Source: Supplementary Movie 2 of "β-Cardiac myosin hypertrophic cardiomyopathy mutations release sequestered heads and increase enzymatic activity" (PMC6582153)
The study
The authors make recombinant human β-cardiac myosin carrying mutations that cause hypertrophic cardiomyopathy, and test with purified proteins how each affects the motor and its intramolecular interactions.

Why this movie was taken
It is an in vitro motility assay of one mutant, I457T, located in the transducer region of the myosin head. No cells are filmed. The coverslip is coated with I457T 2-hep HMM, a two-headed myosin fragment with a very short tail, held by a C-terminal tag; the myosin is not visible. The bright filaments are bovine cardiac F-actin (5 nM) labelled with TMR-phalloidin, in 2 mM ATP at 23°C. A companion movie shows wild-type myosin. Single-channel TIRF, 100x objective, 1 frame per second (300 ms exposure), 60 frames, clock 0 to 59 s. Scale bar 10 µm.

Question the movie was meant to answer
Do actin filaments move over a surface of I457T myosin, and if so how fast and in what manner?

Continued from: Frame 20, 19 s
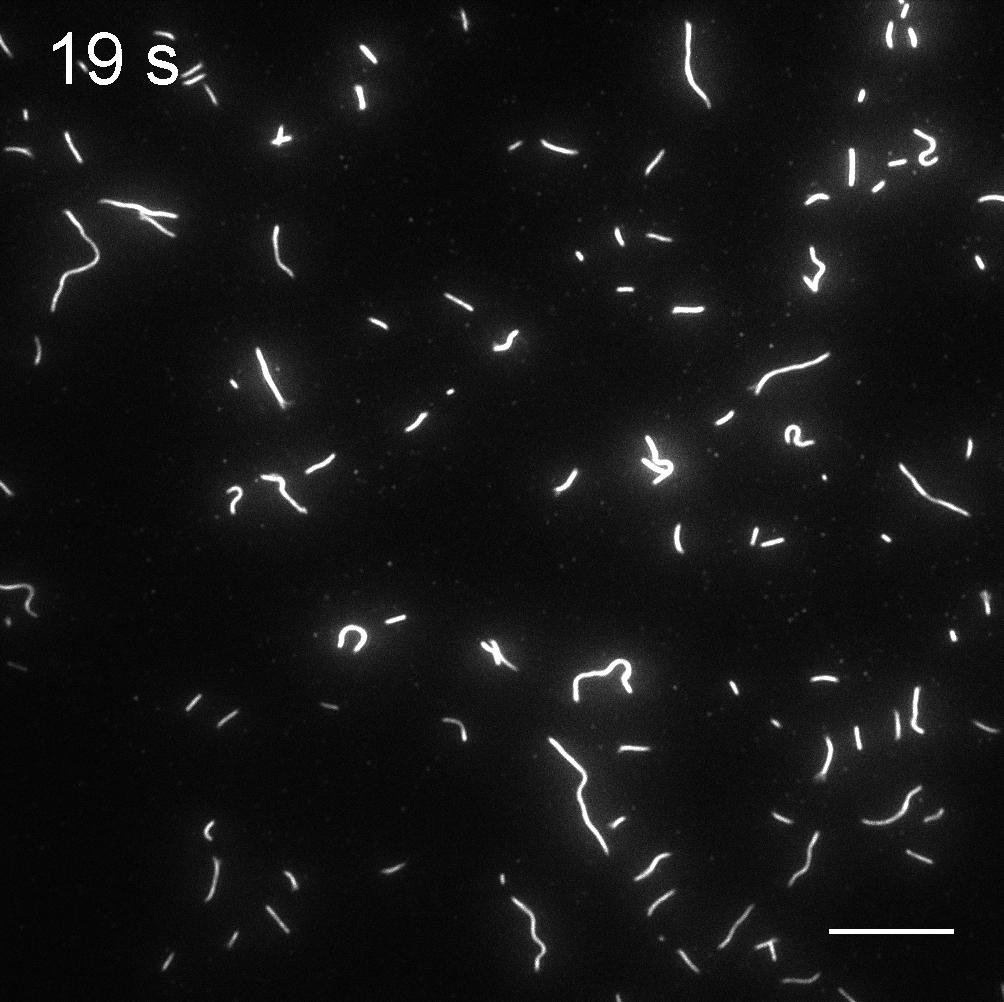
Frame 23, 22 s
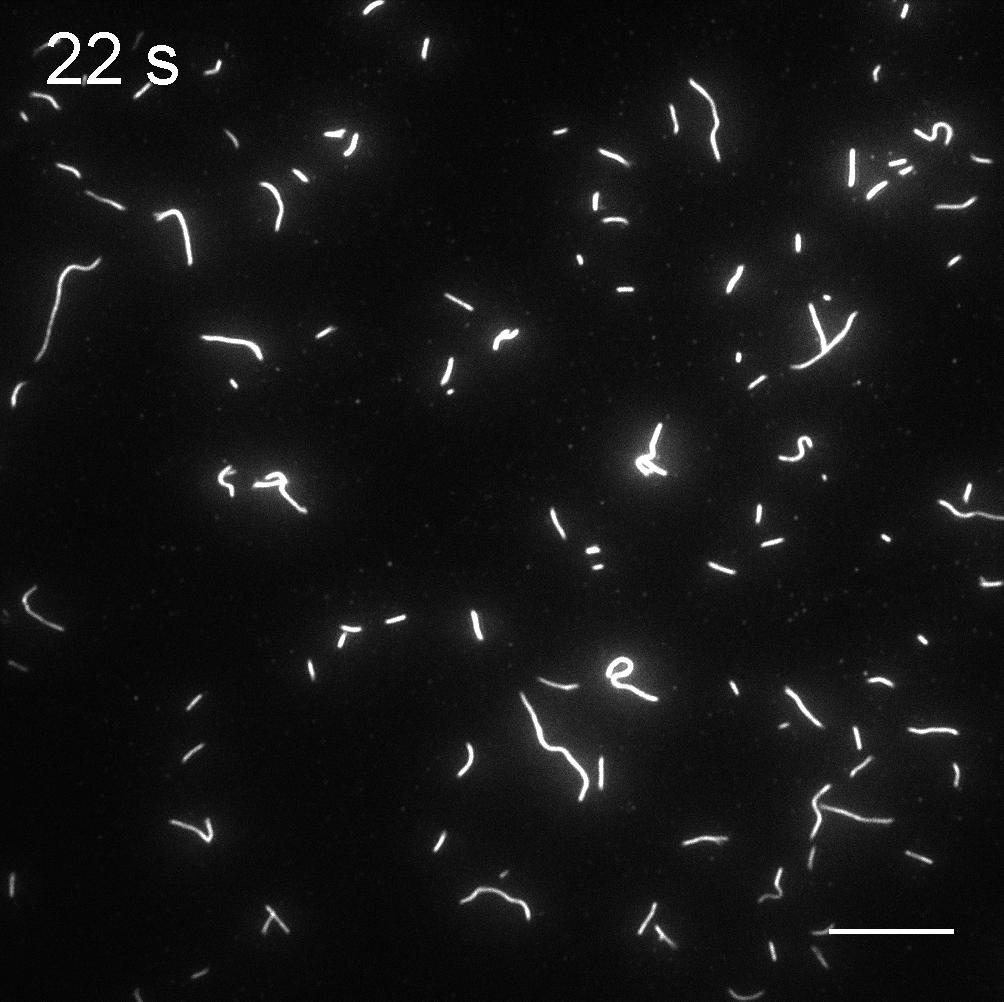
I457T heads still drive unpinned filaments at about 1.2–1.5 µm/s, unchanged from the previous interval. The crossed pair at upper left is now fully apart, its members having left in opposite directions. The W-shaped outline right of centre was also an overlap: a short and a longer filament leave it in opposite directions. A short mobile filament passes the end of a roughly 3 µm stuck one without being caught, so immobilisation does not spread through contact.

The small hooked filament right of centre, the S-shaped one caught at about 15 s, keeps one end fixed while the rest changes from L to U to S, one shape each second. Swivelling about one spot suggests a very localised attachment, probably one non-cycling head, and it has now held for about 7 s.

Arrest need not be complete: the arched lower filament's front creeps forward at roughly 0.5–1 µm/s while its rear moves faster, so the slack becomes a loop. Its front is probably dragged, not locked.

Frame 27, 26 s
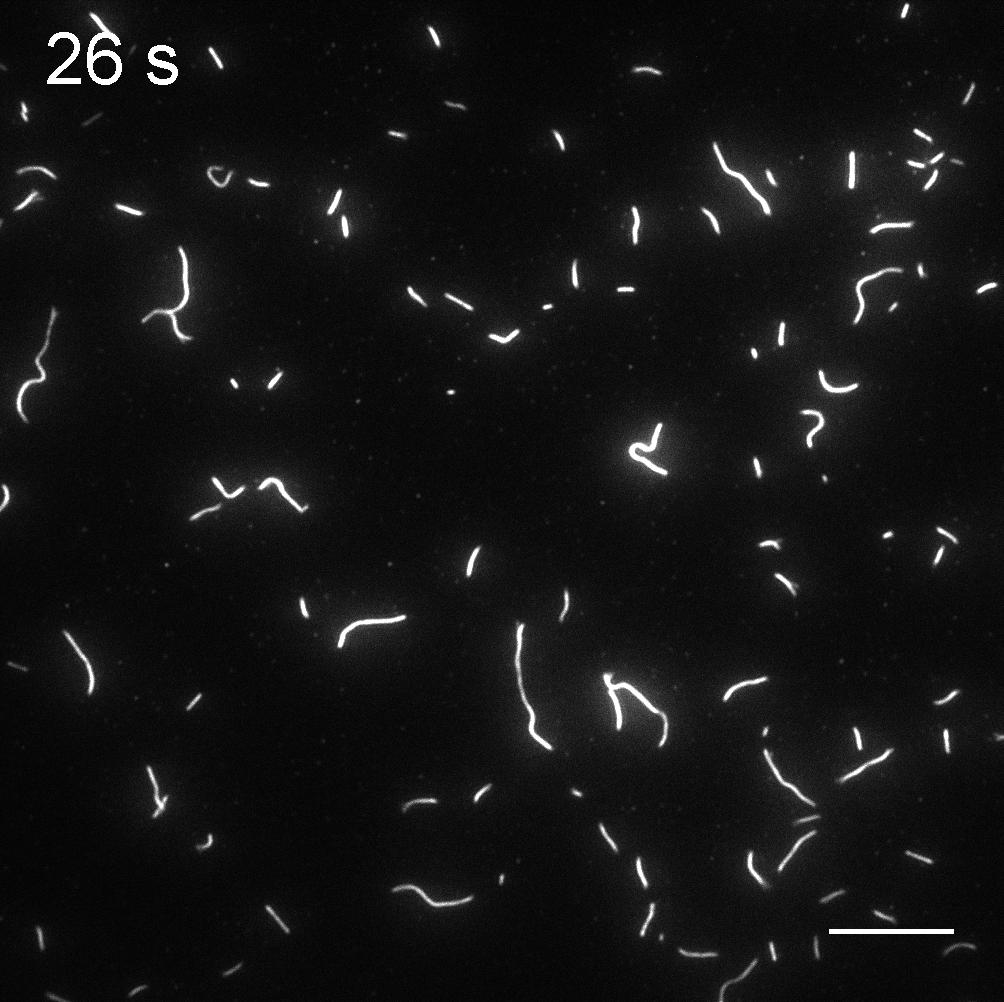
I457T heads still drive unpinned filaments at about 1.3–1.5 µm/s; two long ones, near the top and below centre, advance about 5.5–6 µm in these 4 s.

The new event is a joining. Left of centre, the filament whose front was caught at about 11 s is about 4.8 µm long and has been writhing near an immobile 1.7 µm one. Between 25 and 26 s they become one continuous L-shaped line of about 6.3 µm, close to their sum, from the first's pinned end to the far end of the second. Its swinging rear probably met the short filament end to end; actin can anneal this way, though abutting or slightly overlapping tips would look the same.

Some arrests prove brief. The crossed pair right of centre separates by 24 s, the shorter filament's front halts and its rear crumples, but by 26 s it is a U with its front moving. The lower loop also opens. The small hooked filament keeps refolding around its fixed end, from S to hairpin to question mark. At upper right, a pinned filament shows only as pieces at 26 s, probably because its free part swings out of the thin TIRF layer.

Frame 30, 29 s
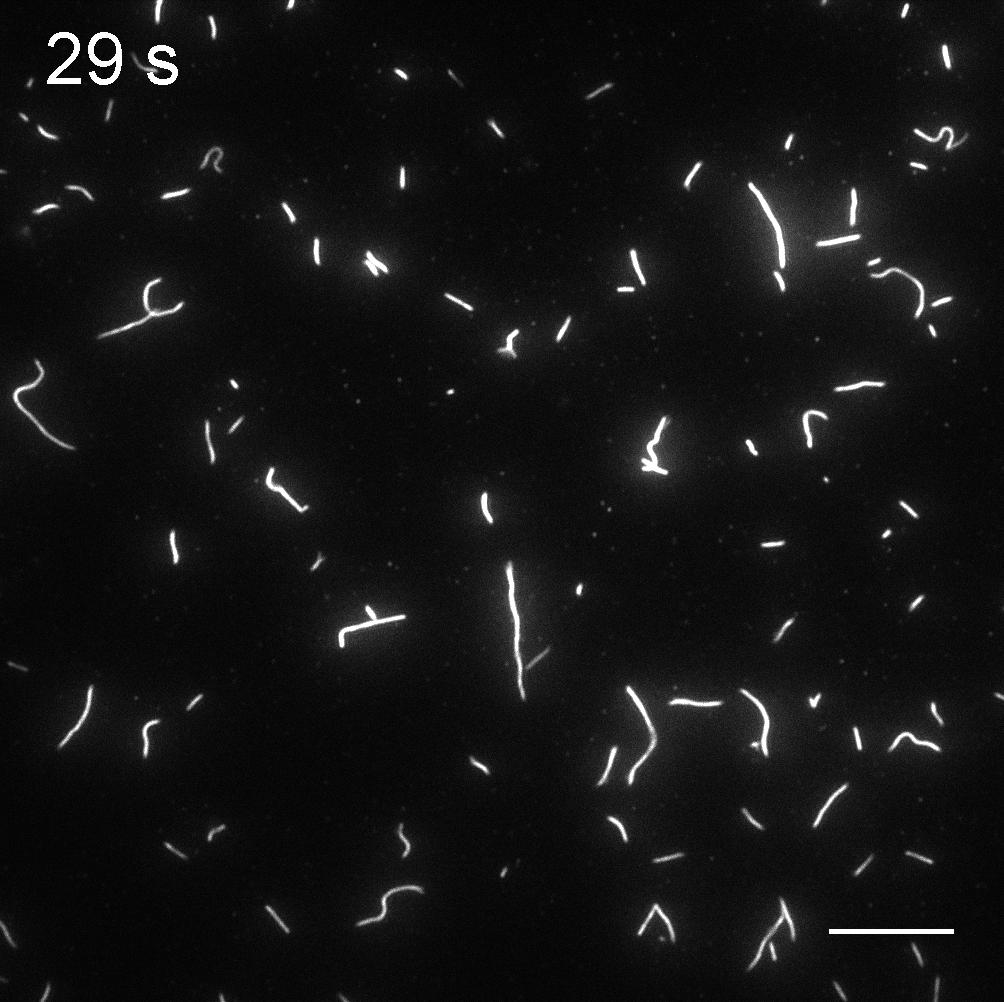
I457T heads still drive unpinned filaments at 1.3–1.6 µm/s; the long filament below centre straightens while covering nearly 5 µm in 3 s, so there is no sign of slowing.

The new event is a release. The straight, roughly 3 µm filament at upper right, immobile since about 17 s, starts to slide and speeds up from about 0.6 to 1.4 µm/s over 3 s. The former U below it draws out straight as its front goes from about 0.5 to 1 µm/s. Such graded recovery fits a few slow-releasing or damaged heads letting go one by one along each filament.

Firm attachments persist. The small hooked filament refolds each second around the same end. The bright hairpin near it keeps its upper end nearly fixed while the rest crumples; its straight lower limb is the short immobile filament it slid across earlier, so a single hold at its front would be enough.

At upper right, the pinned filament is whole again from 27 s, a continuous wavy outline still held at the same end.

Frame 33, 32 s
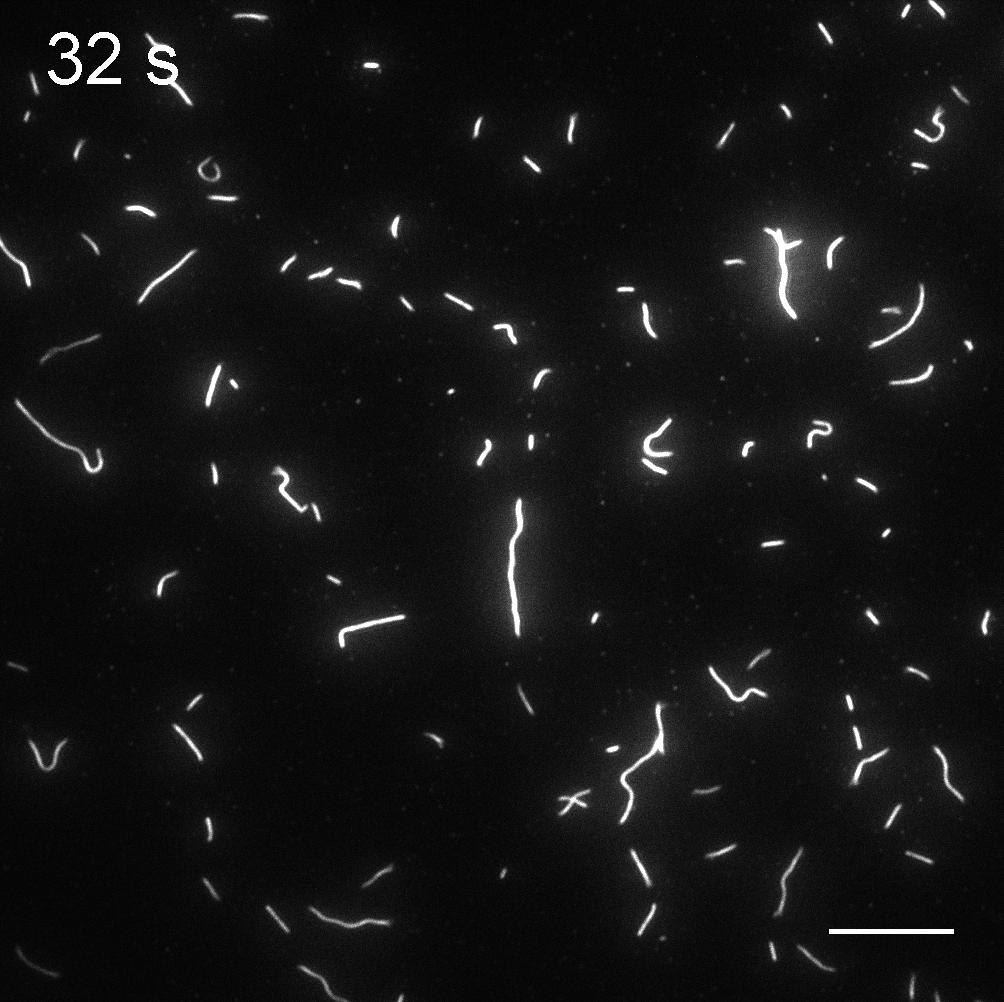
I457T heads still drive unpinned filaments at about 1.2–1.5 µm/s; the long central one advances about 5 µm in 3 s, showing no fatigue. At upper right, a shorter filament slides across a long moving one while both keep their pace, so heads still reach the actin at the crossing.

The bright hooked filament right of centre now lies clear of the short immobile one beneath it and keeps its upper end fixed, so one attachment is sufficient to hold it. The small hooked filament also keeps refolding, and a faint one at upper left curls nearly into a ring.

The joined, roughly 6.3 µm L-shaped filament below and left of centre neither slides nor writhes, even as a short neighbour leaves it. It is probably held at least at the first filament's pinned tip and along the formerly separate short piece, leaving no free length to buckle, in contrast to filaments pinned at one end. Lower right, another filament folds as its front stalls, then opens and advances by 32 s, a brief hold.

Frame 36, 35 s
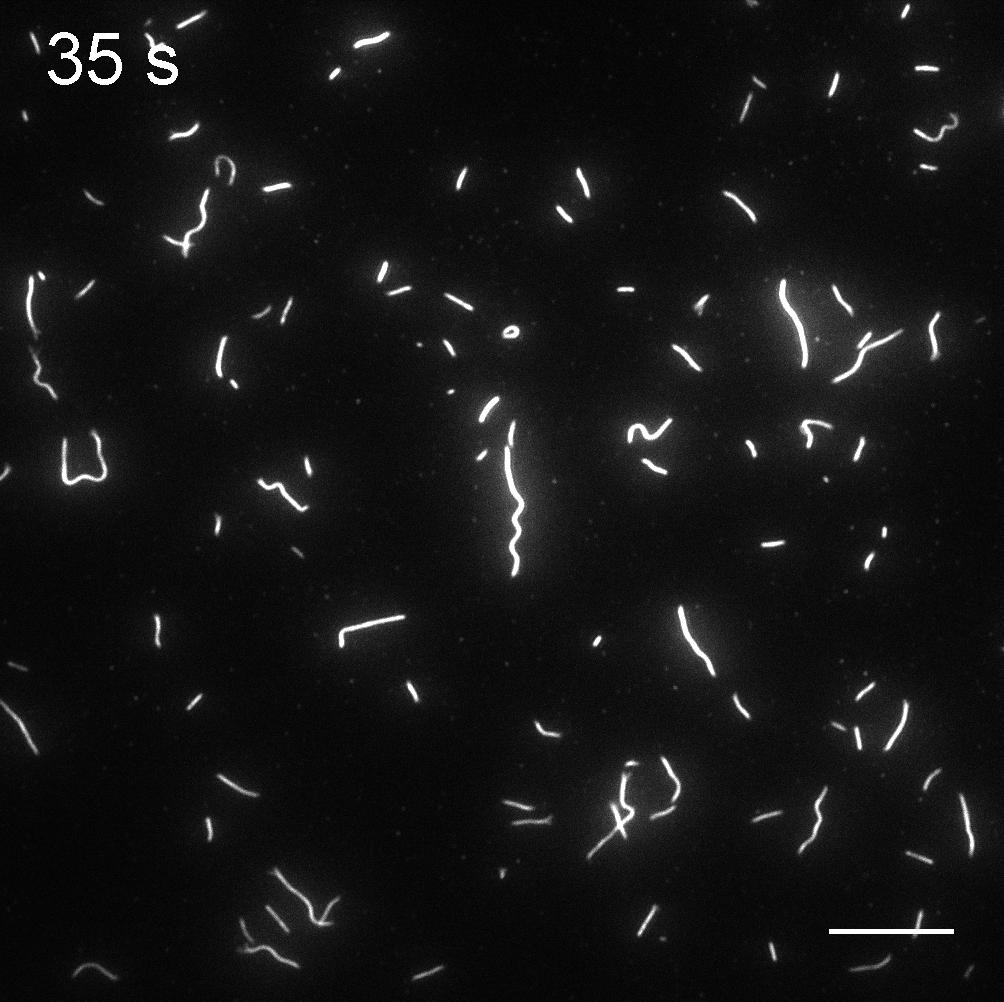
I457T heads still drive unpinned filaments at about 1.2–1.5 µm/s, the fastest near 1.8. A V-shaped filament right of centre pulls straight as its front covers over 5 µm in 3 s, and the T-shaped outline above it proves to be two filaments that leave in opposite directions.

The long central filament shows a brief drag and recovery. Its front gains only about 1 µm in the first second while its rear gains 1.6 µm, throwing it into several small waves; the front then regains full speed. The bends stay almost in place while the actin threads through them and its front half straightens. Many short waves rather than one broad arch suggest that closely spaced heads restrict sideways movement.

With fewer constraints, pinned actin bends much further: the short filament near the centre, held by one end since 9 s, curls into a ring about 1 µm across. At left, a hooked filament's front nearly stalls as its rear advances, widening it into a U. The L-shaped filament remains immobile. Near the top, a filament about 3 µm long appears at 35 s where a second earlier there was only a faint blur, probably captured from solution by surface heads.

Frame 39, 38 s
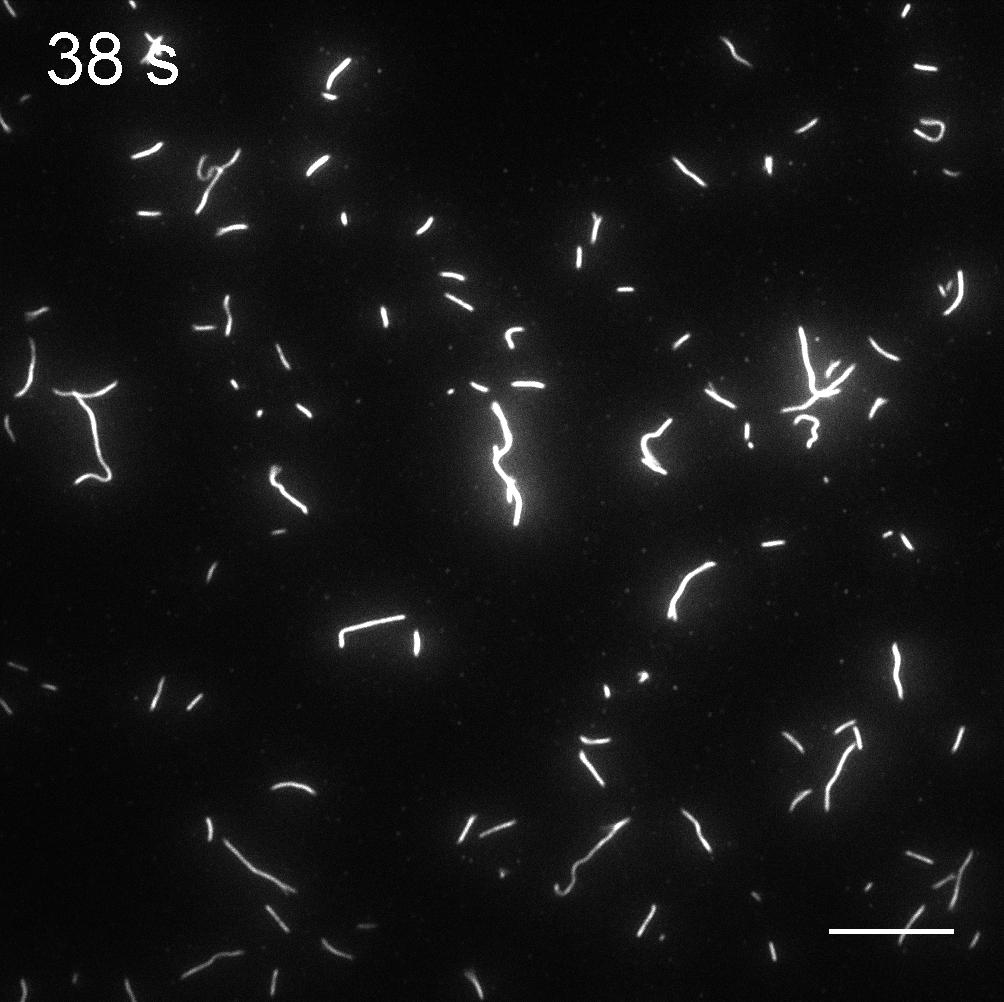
I457T heads still drive unpinned filaments at about 1.2–1.5 µm/s. A 6 µm filament right of centre swings onto a new heading over nearly 5 µm in 3 s.

The long central filament and a short one beside it slide past each other in opposite directions, each at about 1.2–1.5 µm/s, so neighbouring heads can drive nearly touching filaments according to polarity. In the last second the long filament's front slows to about 0.9 µm/s while its rear continues, bending its middle beside a fragment under 1 µm long that itself drifts and pivots. At the crossing on the right, a descending filament's front bends sharply along the other filament instead of going straight over, so contact can deflect a tip without stopping it.

The small central ring opens within a second into a hook, still attached, probably by elastic recoil. At left, the U unfolds as its front regains about 1.1 µm/s, so that hold was brief. The two hooked filaments right of centre keep refolding around their fixed ends, and the L-shaped one stays immobile.

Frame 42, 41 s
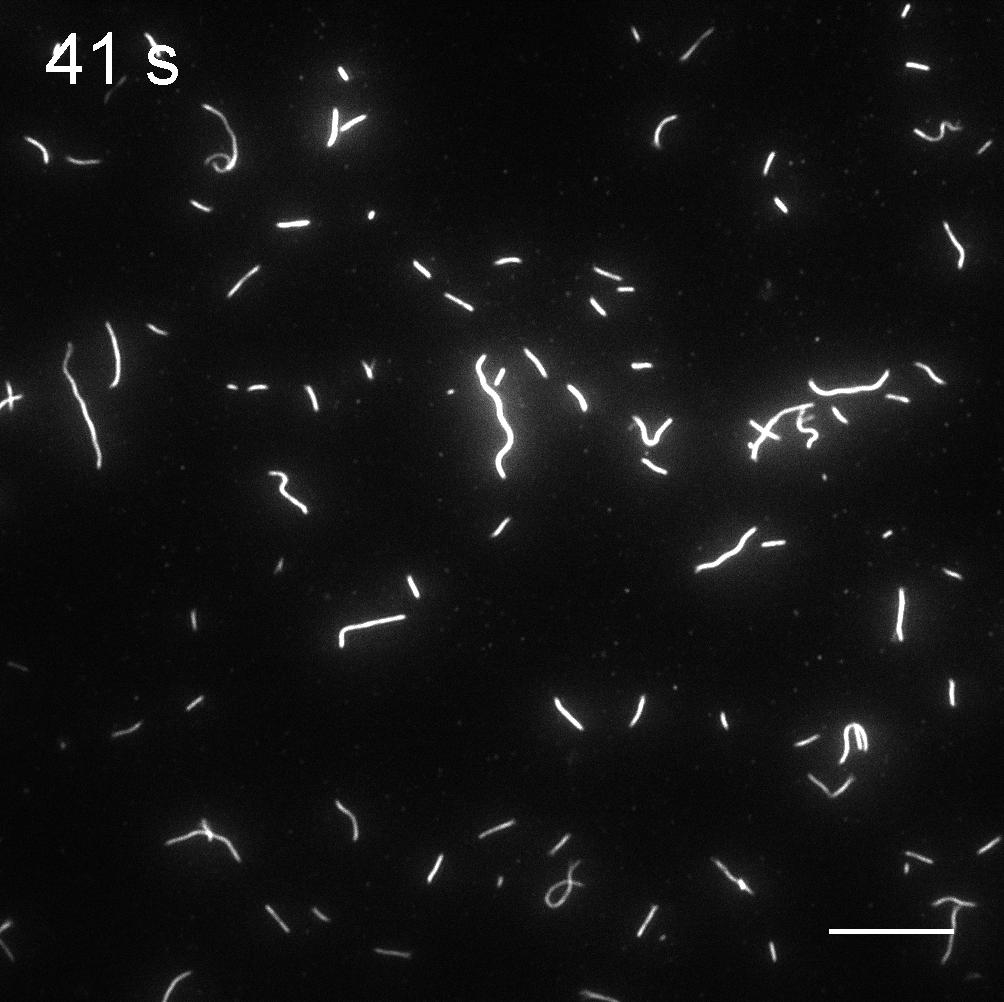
I457T heads still drive unpinned filaments at about 1.3–1.6 µm/s. The clearest change is an escape: the short central filament, folded around one fixed end since 9 s, opens by 39 s, then slides away almost straight at about 1.1–1.4 µm/s. Its hold lasted about 30 s yet was reversible. That is far too long for a cycling head, so it was probably a damaged head or an adhesion that repeated motor pulling finally broke.

At the crossing on the right, the deflected filament draws its body through the sharp corner while its front keeps about 1.5 µm/s, and the other leaves in the opposite direction. Contact changed its heading, not its speed. The long central filament, too, has recovered about 1.3 µm/s.

Slack collects elsewhere. A filament below centre curls into a loop crossing itself, and one at lower right folds into a hairpin as its rear advances, probably behind a held front, though a short neighbour overlaps it. The two hooked filaments right of centre stay pinned; the L-shaped one stays immobile as a mobile neighbour passes its end.

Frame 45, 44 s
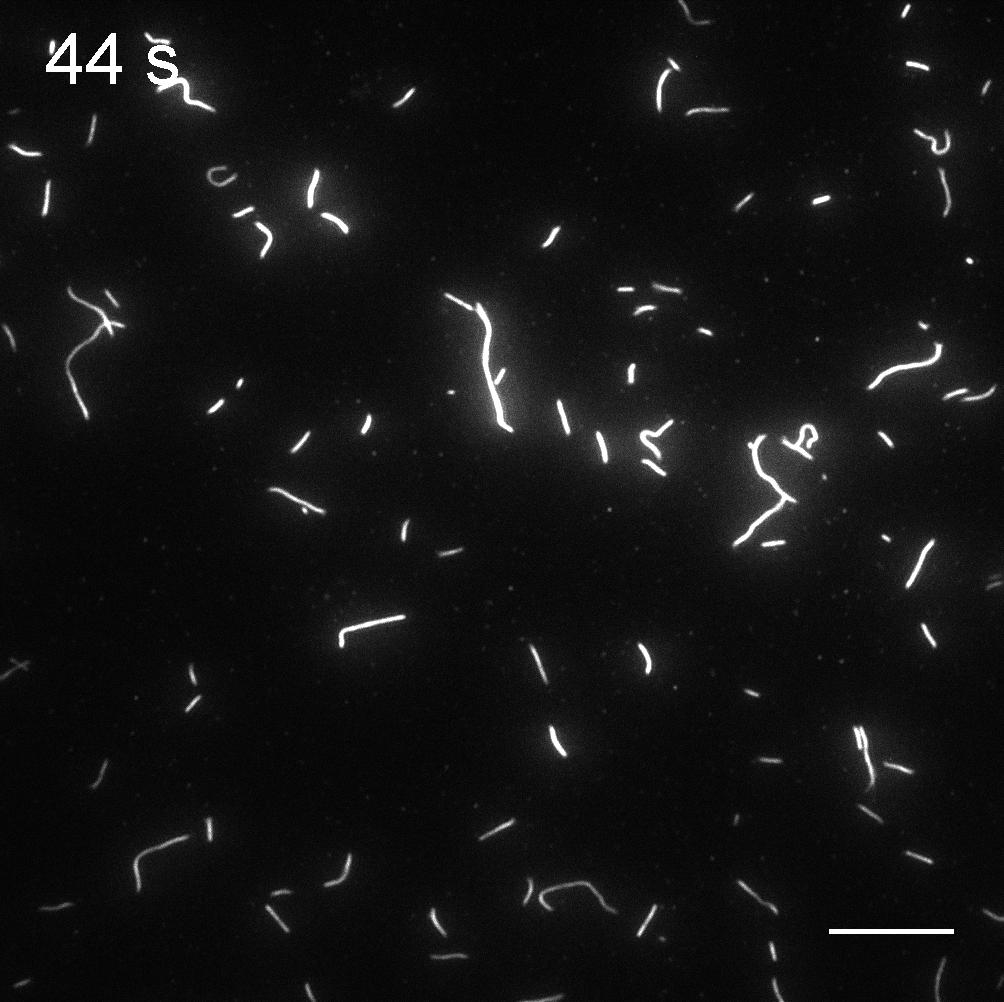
I457T heads still drive unpinned filaments at about 1.3–1.5 µm/s. A very long hold ends: the left-hand hooked filament, pinned at its lower end since the start, pushes its tip past the hold at 42–43 s, straightens and slides on by 44 s. A spot under 0.5 µm long stays at the hold. It may be a stuck fragment that lay under the tip, or the broken tip itself; the filament's length, about 4.6 µm, changes too little to tell.

The long central filament advances about 4 µm in 3 s and loses most of its waves. Other bends run out as the actin threads through them. The filament below centre passes over its own loop and opens into a broad arch with its front still moving, so the loop was a tightly curved track more than stored slack. The lower-right hairpin draws out nearly straight at roughly 1 µm/s, so any hold was brief.

At upper left, a long filament slides off a faint curled one. Below centre, a filament about 2.5 µm long appears at 43 s and glides away, probably captured from solution. Right of centre, two mobile filaments converge until their tips touch at 44 s; the two hooked filaments there keep refolding, and the L-shaped one stays immobile.

